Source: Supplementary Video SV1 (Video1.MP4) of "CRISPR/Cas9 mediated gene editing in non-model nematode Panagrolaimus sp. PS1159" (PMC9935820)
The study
The authors adapt C. elegans microinjection and CRISPR/Cas9 protocols to the parthenogenetic nematode Panagrolaimus sp. PS1159, delivering Cas9 protein with guide RNA into the gonad of adult worms. The target is the orthologue of unc-22, which encodes a large protein involved in regulating muscle contraction.

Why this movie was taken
It documents the microinjection steps and the behaviour of worms in the screening assays. The text cites it for the injection method and for wild-type worms and F1 progeny of injected worms, in liquid and in 0.5% nicotine (an acetylcholine receptor agonist). It appears to be an edited series of clips; the first frame shows a glass needle, the last shows two whole worms. The exact clip order, and which worms and liquid are in each clip, are unsure unless labelled. There is no fluorescent marker; phenol red dye was added to the injection liquid for the video only. Injections used an inverted DIC microscope (6.3x and 40x). Frame interval and scale are not stated.

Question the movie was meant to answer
How are the worms injected, and how do wild-type worms and progeny of injected worms move in liquid and in nicotine?

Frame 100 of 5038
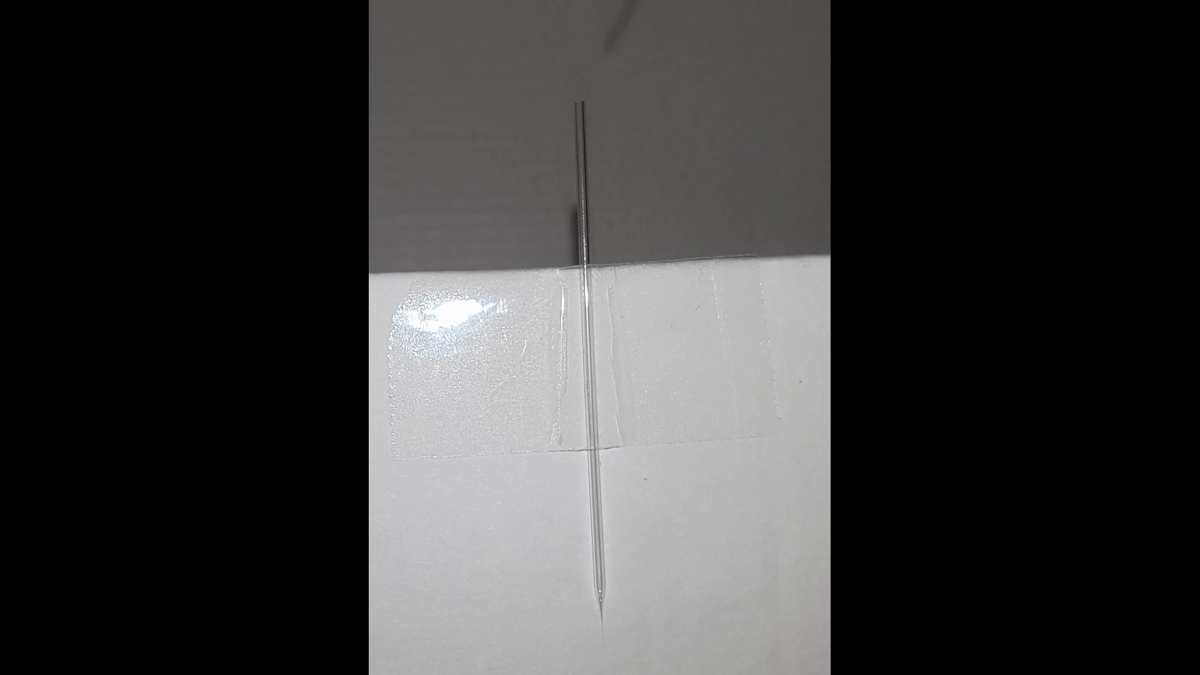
The system is the germline and body-wall muscle of *Panagrolaimus* sp. PS1159, a nematode whose females reproduce without males. Cas9 protein and guide RNA placed in the adult gonad must enter developing oocytes and cut unc-22 there, so that error-prone repair can pass mutations to the F1. Because the worms are parthenogenetic, mutant alleles cannot be combined by crossing. PS1159 is reported to be triploid, so a full knockout would probably require all three copies to be hit.

In *C. elegans*, unc-22 encodes twitchin, a giant sarcomere protein associated with the thick filaments that regulates contraction and relaxation. Motor neurons there excite muscle through acetylcholine receptors. Nicotine opens these receptors persistently, driving wild-type worms into contraction and paralysis, while unc-22 mutants twitch. The swimming and nicotine clips should test whether the *Panagrolaimus* orthologue works similarly.

No worm is present yet, so the frame says nothing about germline or muscle state. It shows only the delivery tool, a glass capillary taped to a support and drawn to a fine point. That taper matters because the tip must pierce cuticle, body wall and gonad without lethal damage. No dyed liquid is evident, so the needle is probably still unloaded.

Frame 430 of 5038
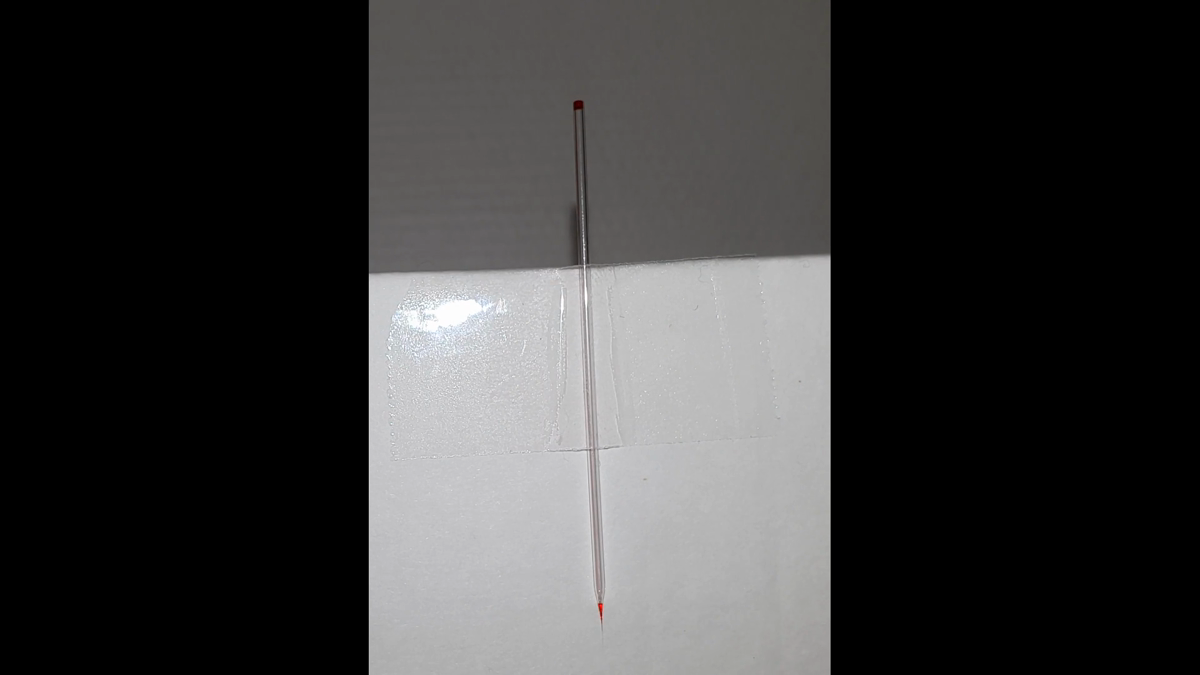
The injection liquid is now being moved to where it can reach the germline, although no worm is involved yet. A phenol red-dyed drop was placed on the blunt open end of the capillary, under the caption "Fill the needle". While the drop sat there, the tip stayed clear; later dyed liquid appears in the taper, with only a faint tint along the shaft. That pattern fits capillary flow along the inner glass wall, probably helped by an internal filament, rather than a column of liquid pushed down.

Back-filling brings a tiny volume to the tip with little trapped air. This matters because Cas9–guide RNA complexes are large and must be delivered directly into the gonad, from which they can reach developing oocytes. In *C. elegans*, a shared germline cytoplasm helps spread them; nothing here shows whether PS1159's gonad does the same. The dye reports liquid position only, not whether Cas9 is present or active.

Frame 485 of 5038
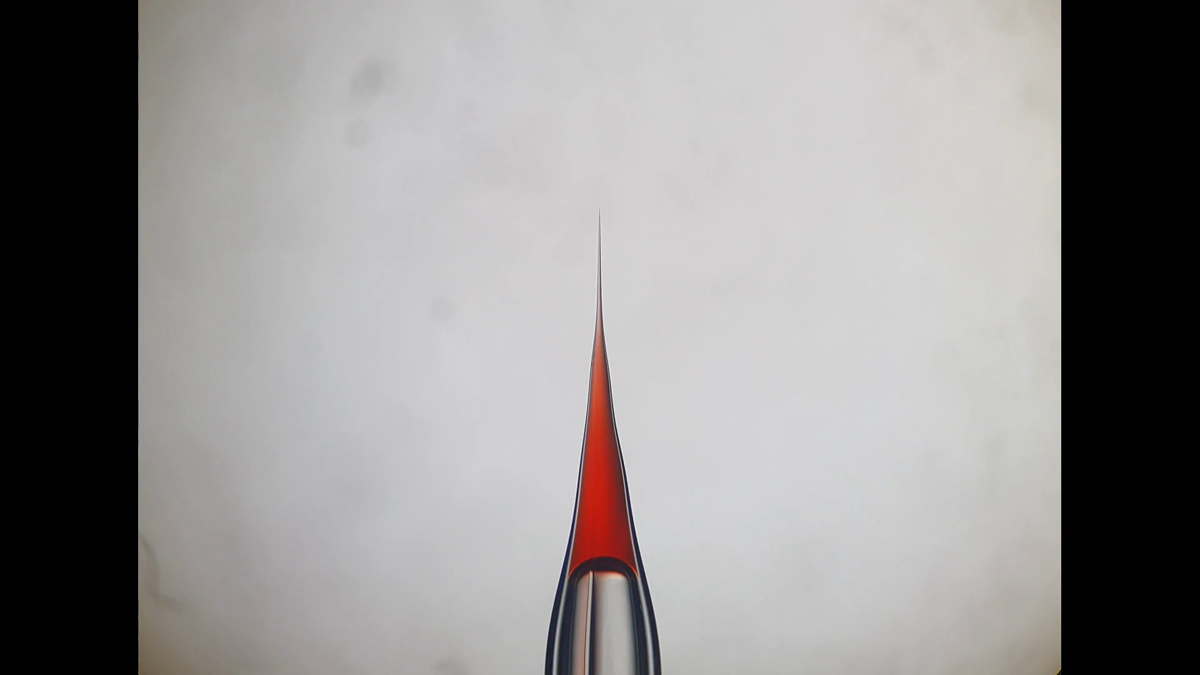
The injection liquid is ready to be delivered to a germline, but no worm has been touched and no editing can have begun. Until the cut to this magnified view, the filled capillary does not change. The close-up shows phenol red-dyed liquid as a continuous plug in the taper, with no obvious bubbles. Its rear surface curves toward the tip, as expected if the liquid wets the glass, and a thin line runs along the lumen behind it. This strengthens the earlier suggestion that an internal filament drew the liquid forward.

A bubble-free plug matters because air compresses and could make the dose entering the gonad erratic. Dye cannot be made out in the finest part, where the liquid path may simply be too thin to show colour, and no liquid leaves the tip. Whether the tip is open is therefore unknown. It probably needs slight breaking: too narrow would block flow, while too wide would injure the worm.

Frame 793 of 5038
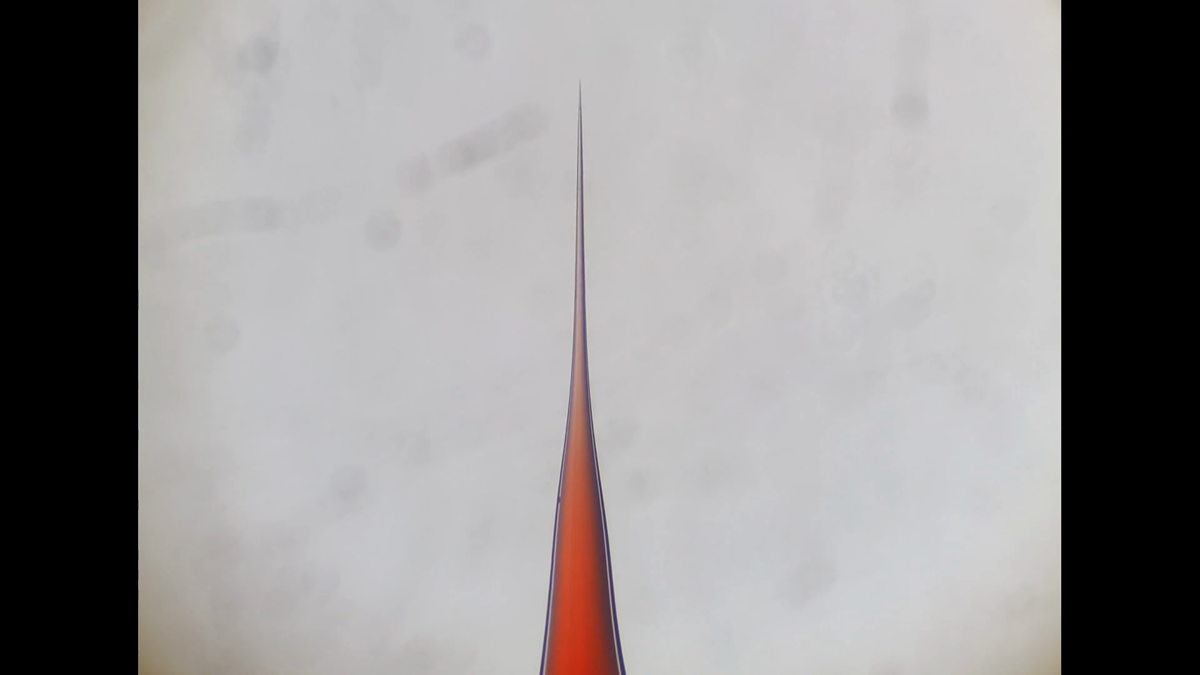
The injection liquid has not moved and no worm or germline is involved yet, so nothing has happened to PS1159 itself. The rear surface of the liquid leaves view only because the needle is being magnified, not because more liquid has entered.

The closer, refocused view does strengthen one earlier point: the phenol red tint fades gradually as the lumen narrows, with no meniscus or air gap interrupting it. That is what a continuous liquid column looks like as its optical path thins, so the injection liquid probably reaches close to the tip, although the last stretch is still too fine to judge.

The caption "Avoid bubbles" confirms that this is the check being made. Besides making the dose erratic, an air bubble pushed into the gonad could probably damage the syncytial or developing germ cells there. No droplet emerges, so whether the tip is open remains unknown.

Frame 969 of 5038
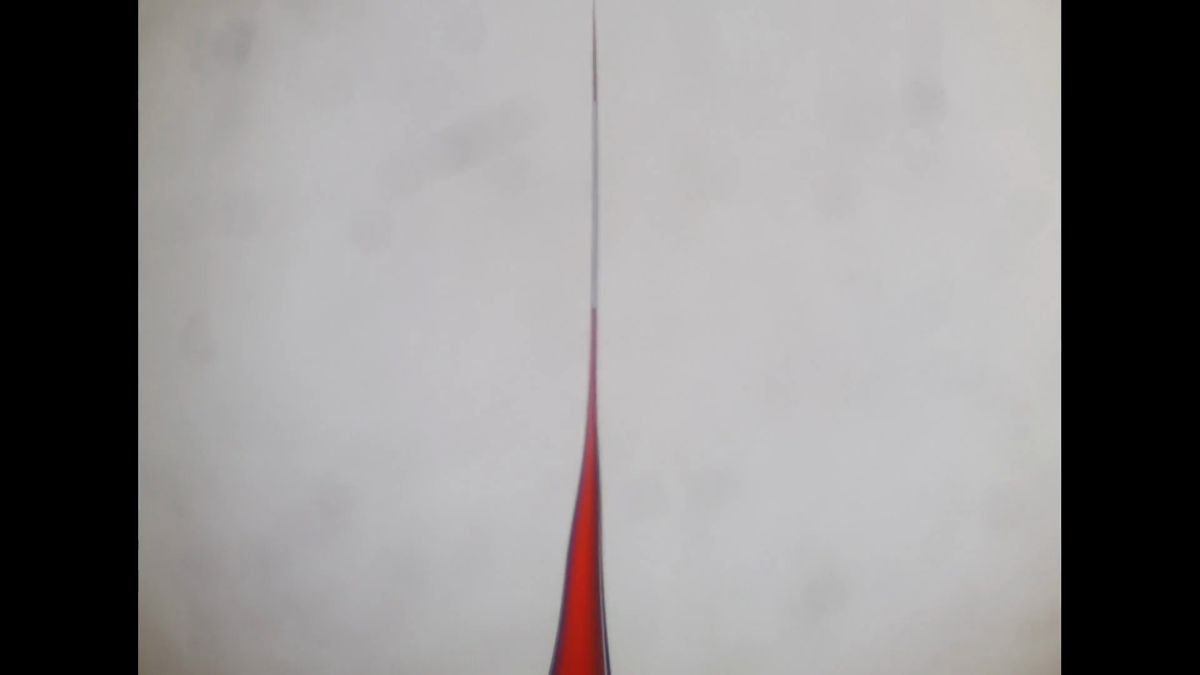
No worm or germline is involved yet. The movie has cut to what appears to be a different needle, with a longer, finer tip, in which delivery to the gonad would probably fail. The phenol red-dyed liquid stops abruptly in the narrow taper, a clear stretch follows, and faint colour resumes nearer the tip. This is best read as a trapped air bubble, the fault warned of in the "Avoid bubbles" caption. The gradual fade in the previous needle, with no such break, now looks more convincingly like continuous filling.

The break keeps its place in the taper as magnification increases, so the bubble is not clearing on its own here. In so narrow a lumen, surface tension probably holds it, and injection pressure would compress the air before moving liquid. An oocyte-producing gonad could then receive too little Cas9–guide RNA, or a sudden surge with air. Few unc-22 mutants among the progeny might then reflect poor delivery rather than inactive Cas9.

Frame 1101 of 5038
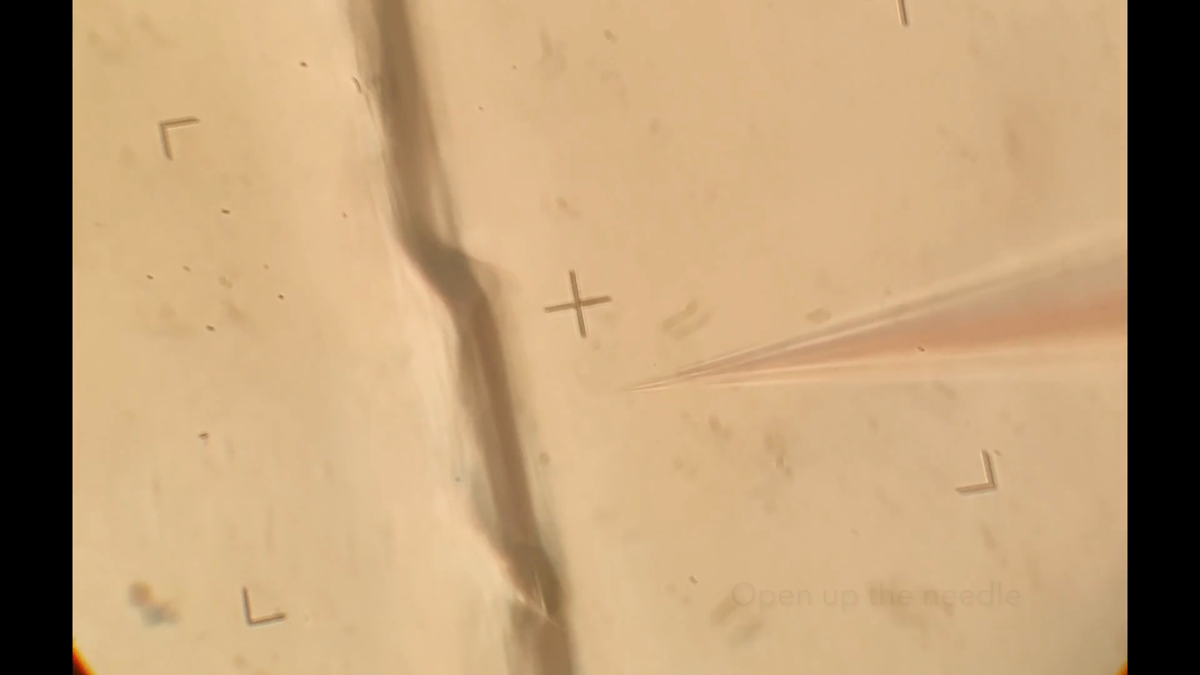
The germline is still untouched, but the procedure now turns to how fast the injection liquid could enter it. The label "bubble" confirms the earlier reading of the clear gap, which kept its length and place until the cut, so the trapped air did not clear by itself.

In the new clip, a dye-filled needle points at a dark, kinked strand as the caption "Open up the needle" appears. The strand is probably a fibre or a rough edge for chipping the tip, as in *C. elegans* protocols; it has ragged margins and no visible pharynx, gut or gonad, so it is unlikely to be a worm. The tip has not touched it and no dyed liquid escapes, so the needle is not visibly open.

A single Cas9–guide RNA complex is only about 10 nanometres across, so the opening probably matters less for letting it through than for flow, clogging and wound size. Resistance falls steeply as the bore widens, but a wider tip tears more cuticle and gonad.

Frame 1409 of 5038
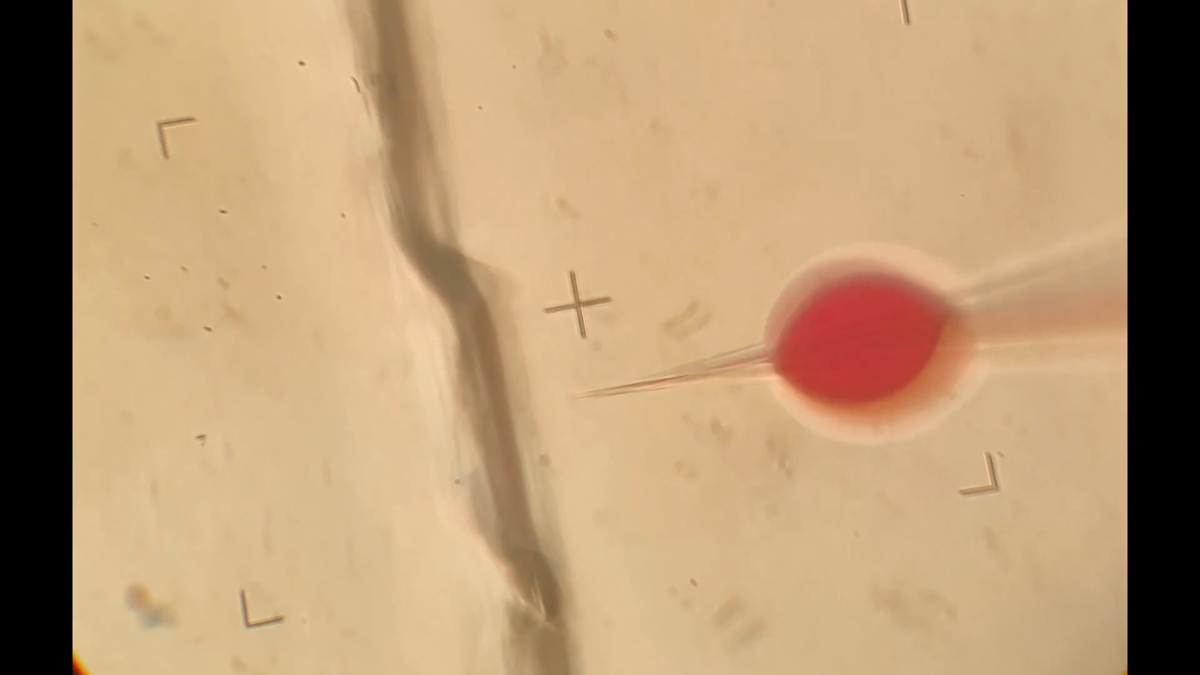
The worm's germline is still untouched, but the injection liquid now has an open path to it. The needle moved close to the strand and drew back slightly. A phenol red-dyed drop then swelled around the tip itself and slid back along the taper. While the needle stayed still, a second drop grew at the tip, slid back and fused with the first, so the collected liquid roughly doubled and flow was continuing, probably under applied pressure. Contact with the strand is not visible, but a light touch probably chipped the tip.

The drops stay sharply bounded instead of mixing away, as expected if the needle lies in oil, which is used in *C. elegans* injections to keep worms from drying. Surface tension probably pulls them back, because a drop on a cone moves toward the wider end. Both drops begin at the tip, so a crack farther up the shaft is not needed to explain the liquid.

Flow into oil does not give the dose a gonad would receive. Too fast a flow could burst it, and too slow could leave oocytes with little Cas9–guide RNA.

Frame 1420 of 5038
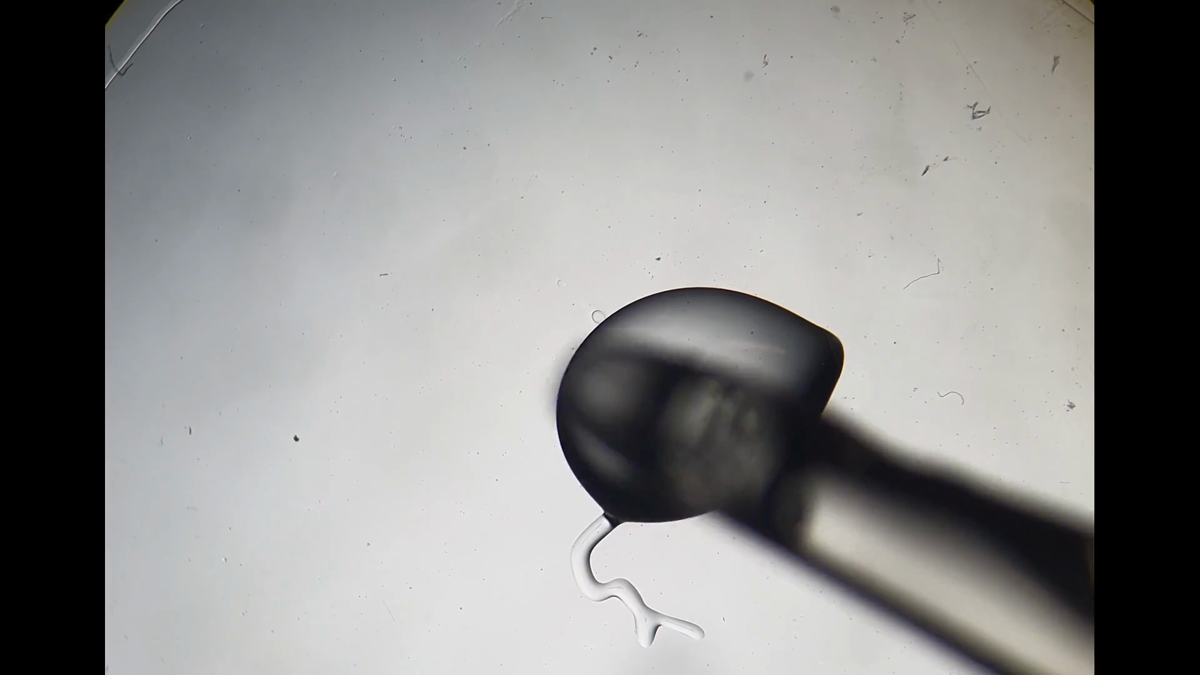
No worm or germline can be recognised yet. The movie has cut to a new clip, which probably shows the surface where PS1159 adults will be held for injection. A clear, sharply bounded drop sits on it while a thick, out-of-focus tool draws back across it. The exposed part of the drop keeps its outline, so no dispensing is visible here. The drop is probably oil on an agarose pad, as in *C. elegans* injections, but its identity is unlabelled.

The winding strand attached to it is smooth and branched, with no pharynx, gut or gonad, and it does not move, so it is probably a trail of the same liquid and not a nematode.

If this is the mount, it matters physiologically: in *C. elegans*, a dry pad draws water from under the worm and sticks its cuticle down, stopping body-wall muscle from moving the gonad off the needle, while oil slows drying. The worm must still be recovered quickly, before water loss harms it and its oocytes.

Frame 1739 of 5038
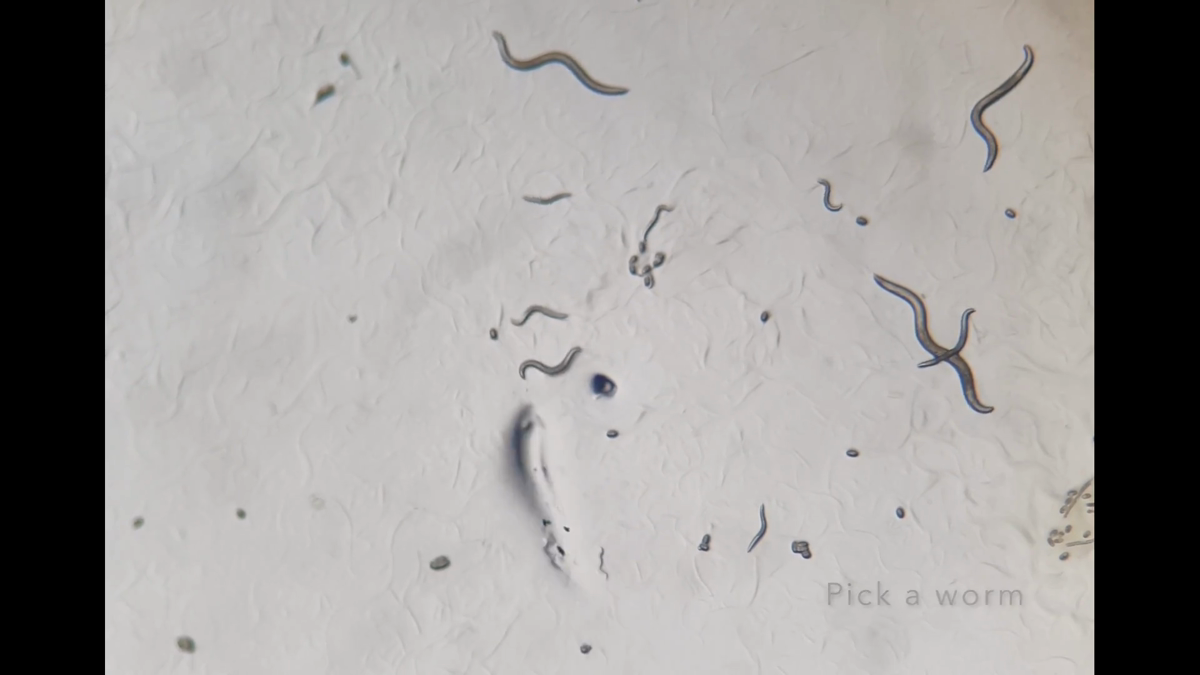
The system now includes living PS1159: an adult is taken from a reproducing culture, probably because its gonad should hold developing oocytes that Cas9 can reach. The pick lies against one large worm; later both are gone, leaving a furrow in the agar, so that worm was probably lifted off, as the caption "Pick a worm" suggests. Smaller worms and oval bodies that are probably eggs lie among the remaining large ones, as expected of a population in which females reproduce without males. The gonad is not resolved, so the worm's reproductive stage is inferred from its size.

The remaining worms hold nearly the same bends, but the sinuous tracks across the agar record earlier crawling, driven by alternating dorsal and ventral body-wall muscle contraction.

The label "Drop of oil" confirms the earlier identification. Before the cut, the drop enlarged and spread over much of the attached strand, and a fine tool left a sharply bounded sphere in it, either an aqueous droplet or trapped air.

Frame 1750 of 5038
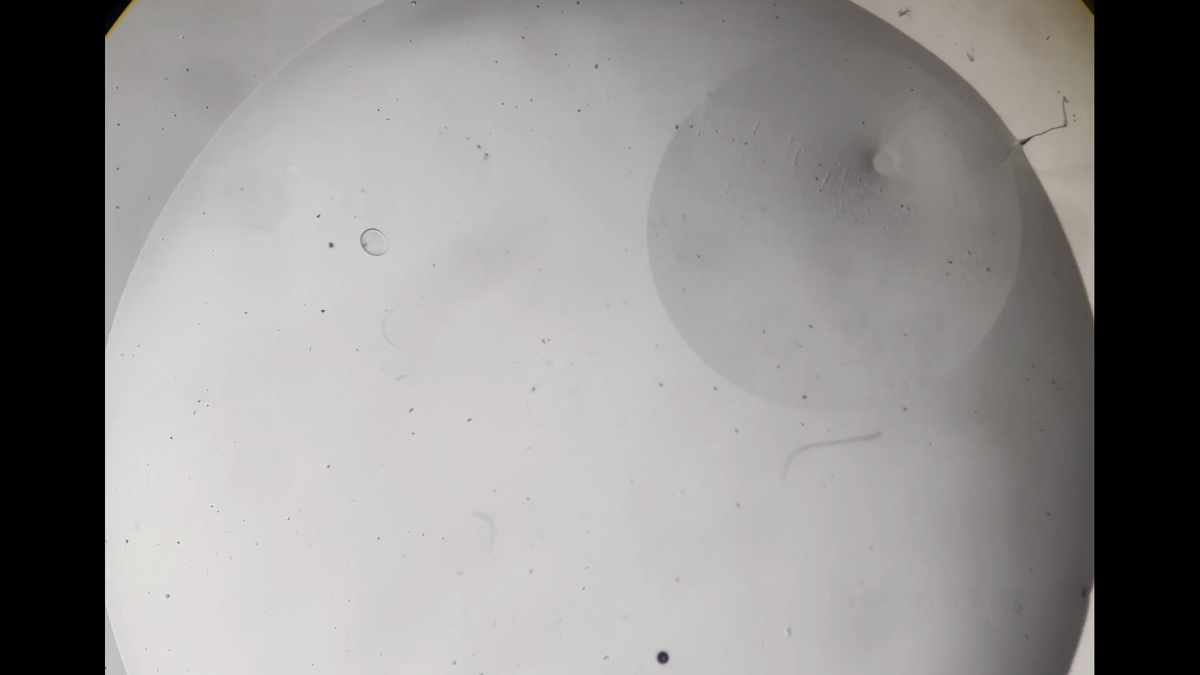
No worm response can be read yet: the movie has cut from the culture plate to what is probably the oil mount, where the picked PS1159 adult would be put down. No body with a recognisable pharynx, gut or gonad is present, so transfer is not shown. The slender, blurred thread in the drop keeps its shape and place since the cut. It is more likely a fibre or scratch than the worm, although a motionless, out-of-focus worm cannot be ruled out.

The large drop encloses a second, sharply bounded disc, so two phases or layers seem to stay unmixed. The disc could be a flattened aqueous droplet or trapped air, and may or may not be the sphere left earlier. The distinction matters for the animal: oil slows water loss across the cuticle, whereas a worm in watery liquid could swim and would not stick to a dry pad. Its gonad would then be hard to hold still for the needle.

